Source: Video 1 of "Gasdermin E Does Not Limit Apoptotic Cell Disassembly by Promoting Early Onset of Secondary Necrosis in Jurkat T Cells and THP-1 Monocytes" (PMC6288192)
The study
The authors disrupt the gene for gasdermin E (GSDME), a protein cut by caspase 3, in human cell lines with CRISPR/Cas9. They trigger apoptosis and test whether GSDME affects membrane permeabilisation and the fragmentation of dying cells.

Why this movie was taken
It is one of a pair of films of Jurkat T cells, one of Cas9 controls (GSDME present) and one of GSDME knockout cells. From the order in the text this is probably the Cas9 control; the file has no caption and the frames carry no genotype label, so this is not certain. Cells sat on poly-L-lysine-coated coverglass, were irradiated with UV (150 mJ/cm2) and were imaged live at 37°C with 5% CO2, 63x oil objective. Single grey panel, differential interference contrast (DIC), no fluorescent marker shown. The paper describes imaging over 4 h after UV; 89 frames, interval not stated, no clock printed. Scale bar 5 µm.

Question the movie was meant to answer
How do the shape and surface of these cells change over the hours after UV, and does this depend on GSDME?

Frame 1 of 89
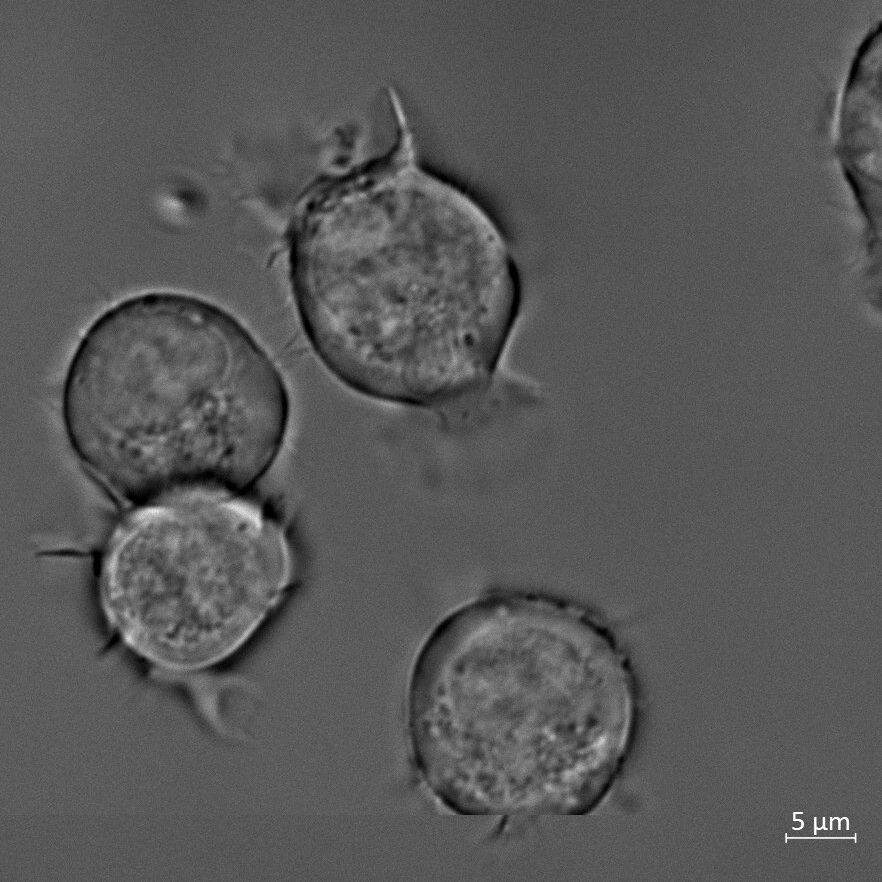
These Jurkat cells, a human leukaemic T-cell line, still look alive and structurally intact, with no apoptotic blebbing yet. Each has a continuous, smoothly curved outline about 13-16 µm across. The upper cell of the touching pair shows a large, pale nucleus filling much of its body, with granular organelles, probably mitochondria and vesicles, gathered on one side. Thin spikes and a few flat, ruffled extensions project from several cells, so the actin cortex is still supporting protrusions and gripping the poly-L-lysine. The lower cell of the pair is smaller with a brighter rim, which could reflect early shrinkage or simply a different focal height.

In other work, UV damage engages the mitochondrial pathway: cytochrome c release activates caspase 9, then caspase 3. Caspase 3 cleaves ROCK1, driving actomyosin contraction and blebbing, and can also cut GSDME, freeing an N-terminal fragment that forms plasma-membrane pores. Pores would let water and ions in, so a cell could go from blebbing to swelling and lysis.

The experiment asks whether GSDME shapes that late step. This is probably the GSDME-containing control, but one film without a membrane-integrity dye can show only shape, not pores or caspase activity.

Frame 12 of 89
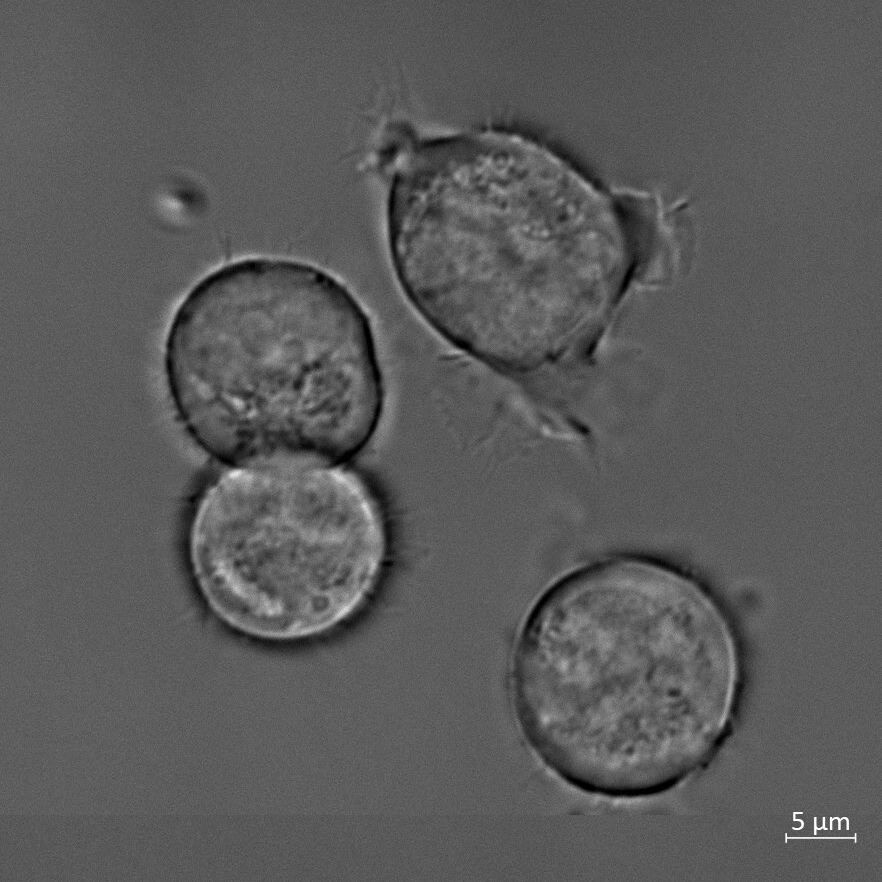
The cells are still alive, and their actin is being rebuilt continually rather than collapsing into apoptotic blebs. The most active cell, above and beside the pair, keeps extending and withdrawing spikes and thin ruffled sheets. One of its processes reached the upper cell of the pair, held on for several frames, then let go, as expected of protrusions driven by actin polymerisation and pulled back by cortical contraction.

The pair's lower cell has withdrawn its larger protrusions and is now rounder, with only fine spikes, while the isolated cell is also smoother. This could be early loss of adhesion or ordinary fluctuation. The lower cell has kept its roughly 13-14 µm diameter, which weakens my earlier suggestion of shrinkage and favours focal height. The pair stays joined, with the upper cell's organelles still gathered toward the contact.

The cells' shared displacement is stage drift, not migration. With no swelling or blebbing, nothing yet suggests the late step where GSDME might act, though upstream caspase signalling could already be under way unseen.

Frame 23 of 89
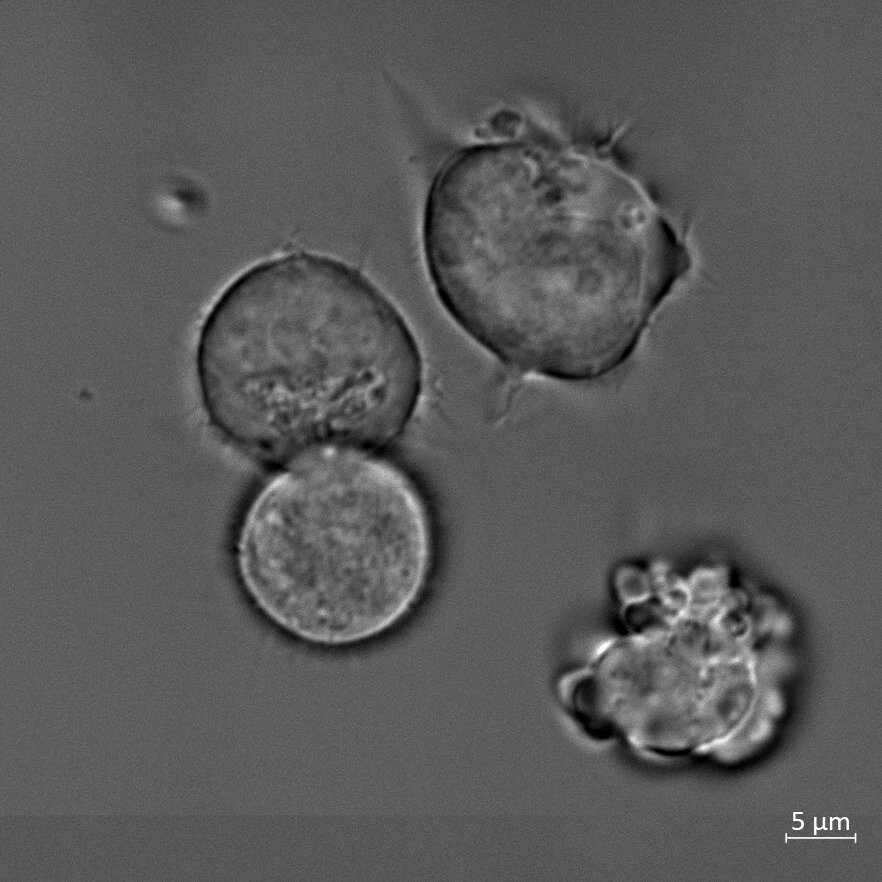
The isolated cell has entered the execution phase of apoptosis. Smooth at frame 13, it contracted from about 16 to 14 µm at frame 14, with small surface bumps, and one frame later blebs covered its surface. Such an abrupt switch fits the all-or-none caspase 3 activation known in other cells. ROCK1-driven myosin is probably squeezing the cortex, forcing cytoplasm out where membrane detaches from actin.

The blebs keep changing size and place, and by now smaller ones cluster on one side, so the cortex is still contracting. The central body is down to about 11 µm, through transfer into blebs, ion and water loss, or both. None has clearly broken free, and no swelling suggests lysis yet. In hindsight, this cell's earlier smoothing was probably pre-apoptotic rounding.

Its neighbours received the same UV but remain intact, so death is asynchronous. The most active cell still remakes protrusions, whereas the pair's lower cell has lost most visible spikes and may be next, although its size is steady.

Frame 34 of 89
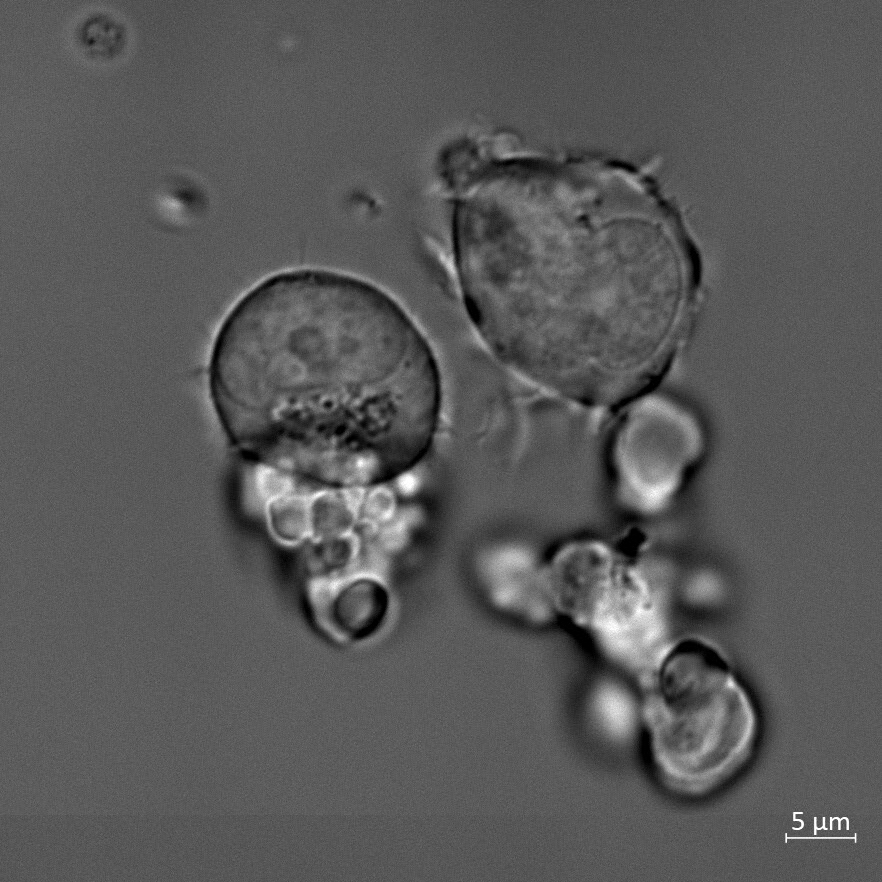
The isolated cell has gone from blebbing to breaking up, and the pair's lower cell has followed it into execution, as its lost spikes hinted. The lower cell was still smooth at frame 24 and blebbed all over at 25. It then pushed out one large, partly granular lobe 8-10 µm across at frames 31-32, which is out of view again by frame 34, when the cell is a smaller cluster of roughly 3 µm lobes still held against its partner.

In the isolated cell, shifting blebs gave way around frame 29 to larger, separate lobes, which then spread apart. One about 6-8 µm across now lies against the most active cell, clear of the rest in this plane, though a thin tether could be out of focus. Probably ROCK1-driven contraction and caspase cleavage of cytoskeletal proteins let the body divide. The big smooth lobes might also be taking up water, but neither cell has ballooned as a whole, so fragmentation here preceded any obvious lysis. Membrane leakage remains untested.

The upper partner keeps a clear nucleus and smooth outline despite touching a dying cell, and the most active cell still remakes protrusions.

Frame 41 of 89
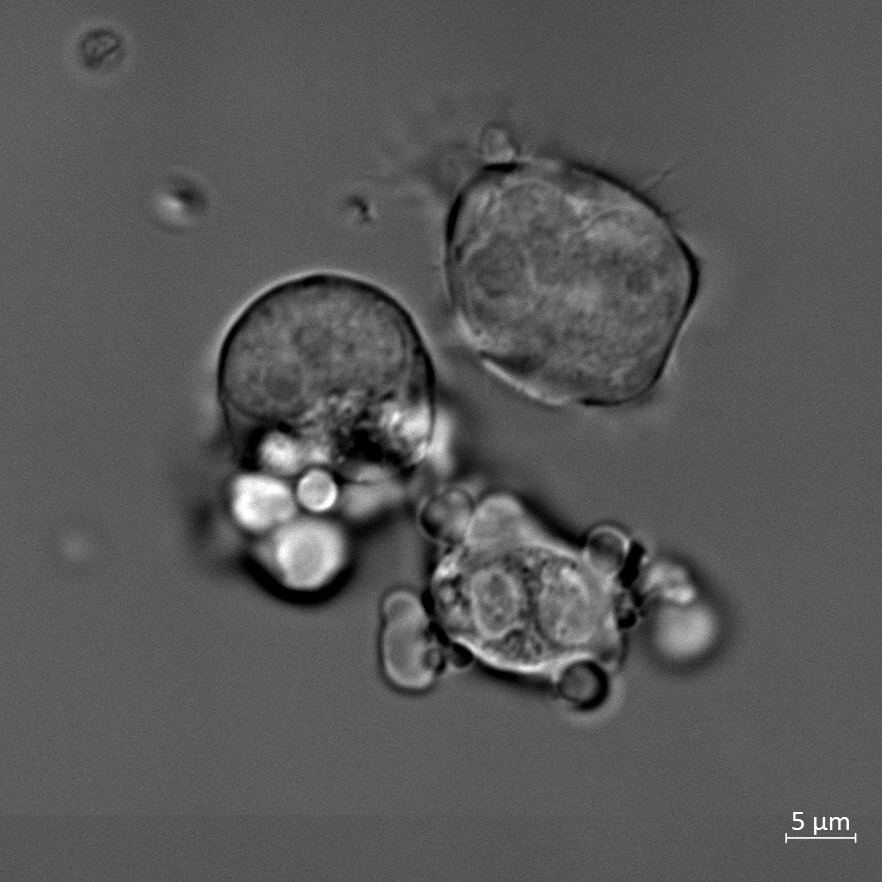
The isolated cell's pieces have probably drawn back together into one main body. It was still spread into lobes at frame 38, then within one frame a broad granular mass is present, and by frames 40-41 it measures about 13 by 9 µm, ringed by smaller vesicles. I was too quick to say the body had divided: the lobes probably stayed joined by cytoplasmic bridges, and renewed contraction or relaxation let their contents flow back. In the companion film, lobed cells can be followed as they draw their lobes back into one round body, which favours this reading. A dying cell sinking in from another focal height is less likely but not excluded. The mass holds two oval compartments roughly 3-5 µm across, perhaps nuclear fragments, though vacuoles could look similar.

Some peripheral lobes are thin-walled and pale, suggesting dilute contents and perhaps water entry, but the main body is not an emptied, swollen ghost. The pair's lower cell now shows fewer, larger lobes, from fusion, swelling or rearrangement.

Both survivors keep their outlines. The most active cell was still protruding at frame 40, so its quieter edge now is not yet evidence of commitment to death.

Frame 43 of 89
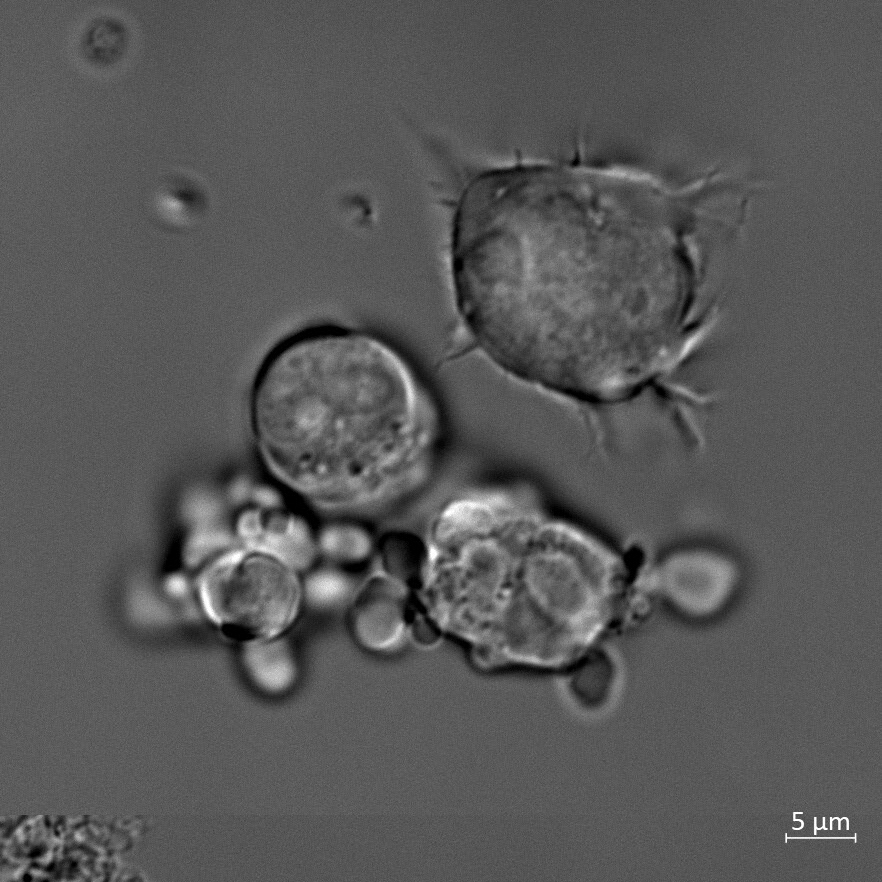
The pair's upper cell has begun rounding and shrinking, much as the isolated cell did before it blebbed. Its diameter falls from about 15 to 13-14 µm, and by frame 43 its organelles no longer form such a distinct cluster. Early apoptotic contraction with ion and water loss is probable, but detachment or a change in focal plane could also alter its apparent size. It has no clear blebs of its own yet.

The pair's lower cell has rearranged into a wider spread of lobes, one about 7 µm across. The persistent crowding suggests that many lobes remain attached or adherent to each other, while a few may have separated.

The isolated cell keeps its granular mass and both oval compartments through frame 43. One outer lobe now tapers toward the body, supporting my idea of cytoplasmic bridges.

The most active cell rebuilt ruffles and then many spikes, showing that its actin machinery still works and that its quieter edge was temporary.

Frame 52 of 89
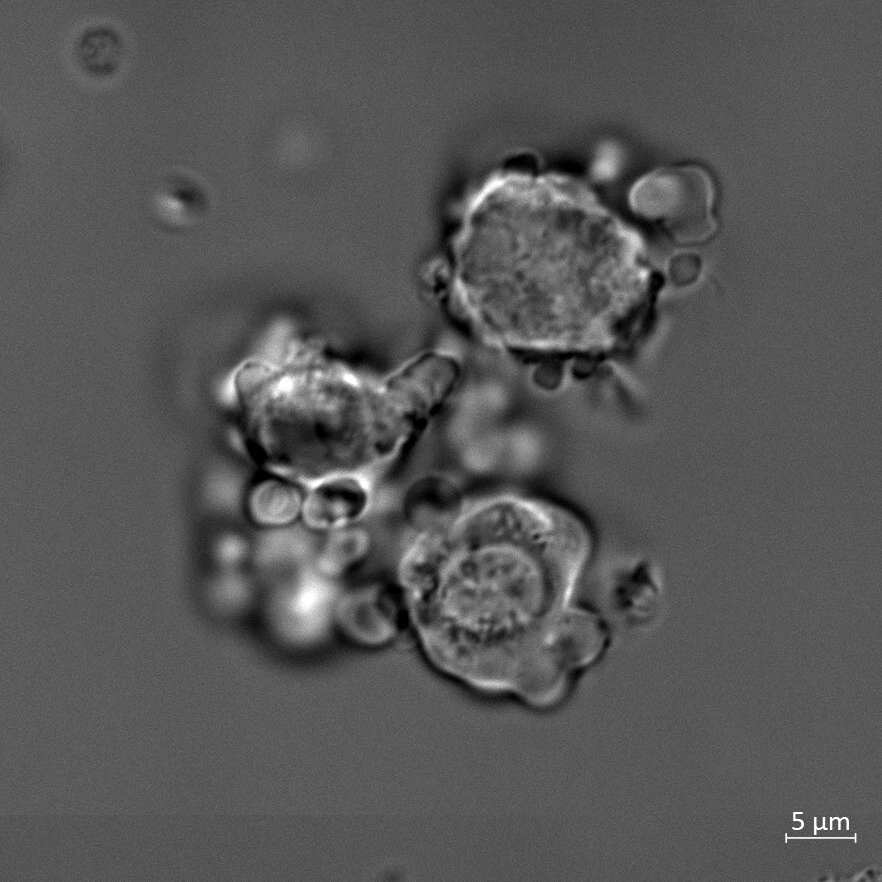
The most active cell has now entered execution, so all four visible cells have shown apoptotic blebbing, each on its own schedule. It still made long spikes at frame 49. By frame 51 it had pulled most of them in, and one frame later small blebs stud its margin, a pale lobe about 6 µm across lies at its edge, and its body has narrowed from about 17 to 13-14 µm. Caspase-activated ROCK1 has probably switched its actomyosin from protrusion to cortical squeezing.

The pair's upper cell was already lobed at frame 44, confirming that its rounding was pre-apoptotic. Its body is now about 9-10 µm across and still pushes out large, shifting lobes. Its lower partner's lobes are mostly out of focus, so they have not necessarily dispersed.

In the isolated cell, the two ovals drew together around frames 45-46, and one round, granular compartment about 7 µm wide replaces them. Fusion, rearranged nuclear material or a vacuole is possible. Clearer cytoplasm and smooth lobes around it hint at water entry, but the cell still holds its granular contents and shows no clear lysis.

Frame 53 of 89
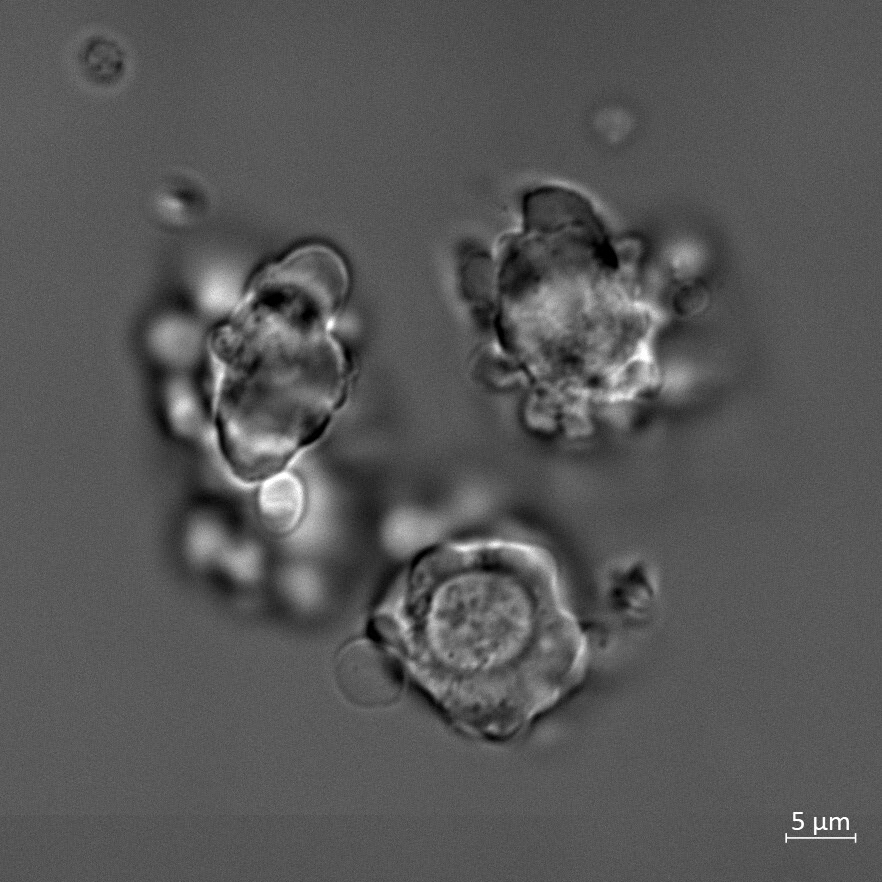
The most active cell has moved into full, forceful blebbing. Its body narrows from about 14 to 11-12 µm while its small marginal blebs give way to more and larger lobes, up to 5-6 µm across, and its last spikes disappear. Probably ROCK1-driven cortical tension is now pushing cytoplasm into the lobes.

The pair's upper cell has lost its two side lobes and is now elongated, with a new smooth cap at one end. Turnover within one frame suggests its cortex can still contract, although rotation could also change which lobes are in view.

In the isolated cell, the 7 µm compartment persists with a sharper border, and nearby lobes have flattened into an angular outline. A thin-walled vesicle beside it, about 5 µm wide, looks almost as empty as the medium, suggesting diluted or leaked contents. The body stays near 13-14 µm and granular, so whole-cell lysis is still not evident.

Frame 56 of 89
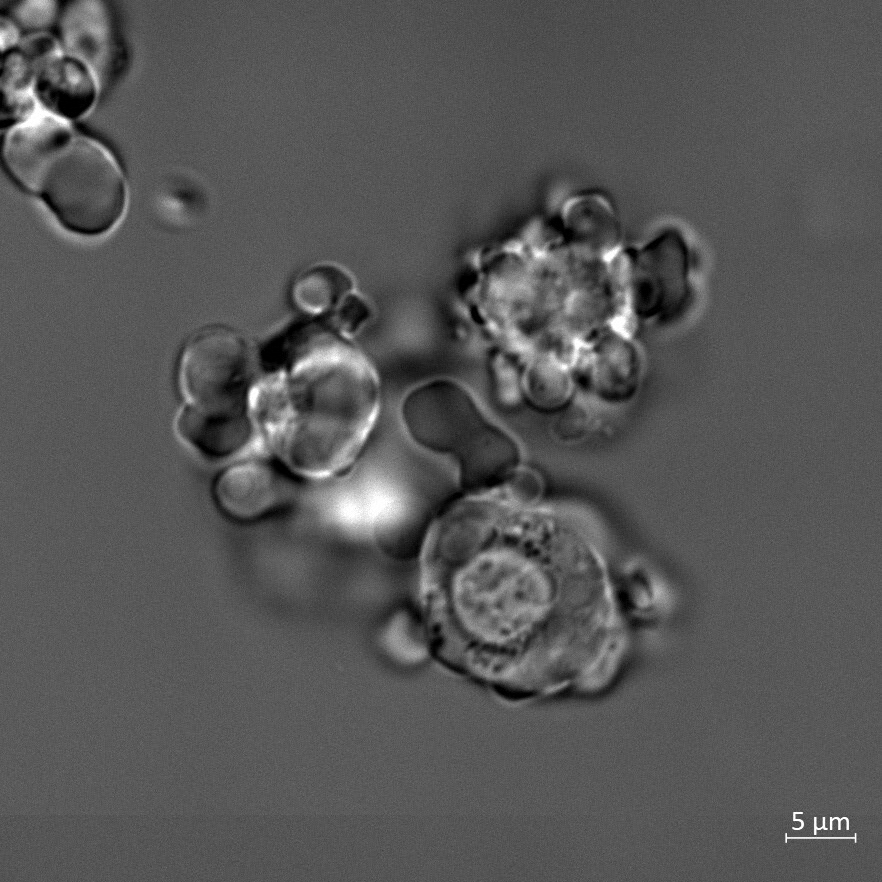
The three dying cells visible here are now in different phases, and the isolated cell looks closest to losing its volume control. Its angular outline has rounded up by frame 54, and pale, smooth lobes keep changing at its edge, including a dumbbell-shaped one about 8 µm long. Dark granules, probably mitochondria or vesicles, now stand out in clearer cytoplasm around the 7 µm compartment. The compartment's sharp border and dark flecks make a nucleus with clumping chromatin likelier than a vacuole. Water entry would fit, but the body is still 14-15 µm across, so neither marked swelling nor lysis is established.

The most active cell first contracts into a compact core ringed by 1-2 µm blebs, with one larger lobe on one side, which give way by frame 56 to fewer lobes of 3-5 µm, through merging or growth. The pair's upper cell rounds up and redistributes its lobes, some on narrow necks.

A fragmented cell has drifted in from outside since frame 55, which shows that dying cells here can move far. Its arrival across the field edge is visible, however, and no such arrival came before the isolated cell's earlier regathering, so only a cell sinking in from another focal height remains as an alternative there.

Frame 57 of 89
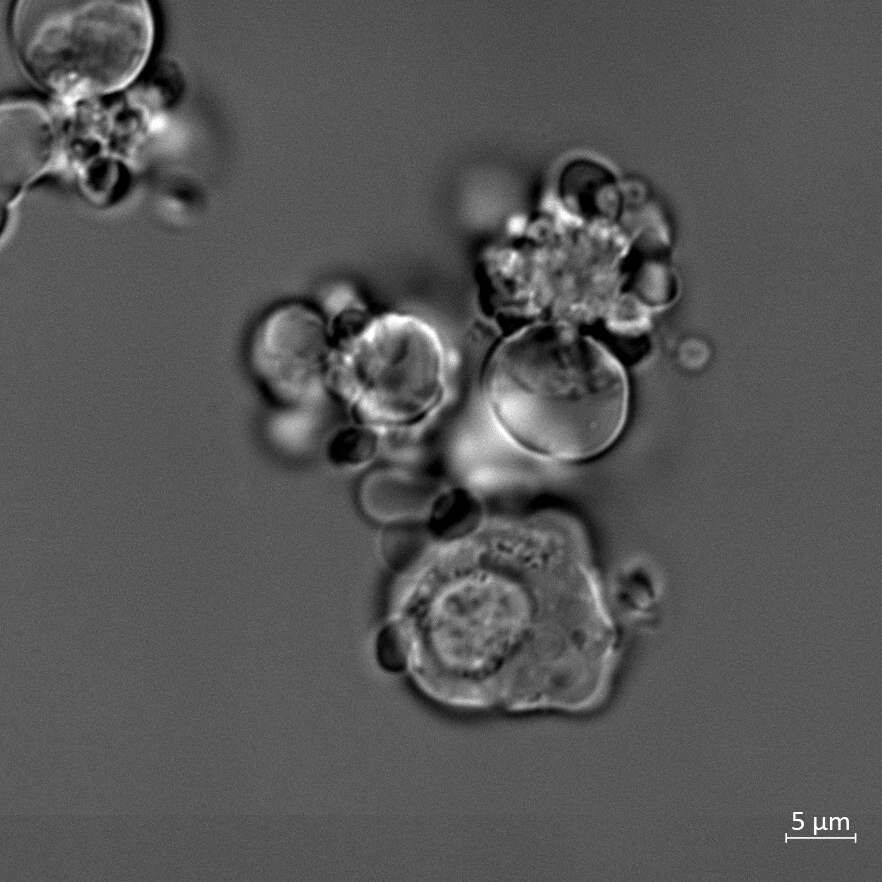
The most active cell has shifted from many small blebs to one giant balloon. Within one frame, a smooth, thin-walled sphere about 10 µm across replaces the 3-5 µm lobes on one side. It stays against the granular core, whose material reaches in near the contact while the far side is nearly clear. Membrane has probably detached widely from the cortex, letting fluid cytoplasm in while organelles lag behind. Water entry is plausible, and GSDME pores could cause it, but so could lobe fusion or fluid squeezed from the core, which looks somewhat smaller.

The drifted-in cell carries a similar balloon beside its granular remnant, and balloons of this kind also form in the companion film, so this form is not unique to one cell. The pair's upper cell now has a rounder, 6-7 µm body with rearranged lobes, perhaps partly through rotation. The isolated cell turns angular again but keeps its probable nucleus and dark granules, without evident lysis.

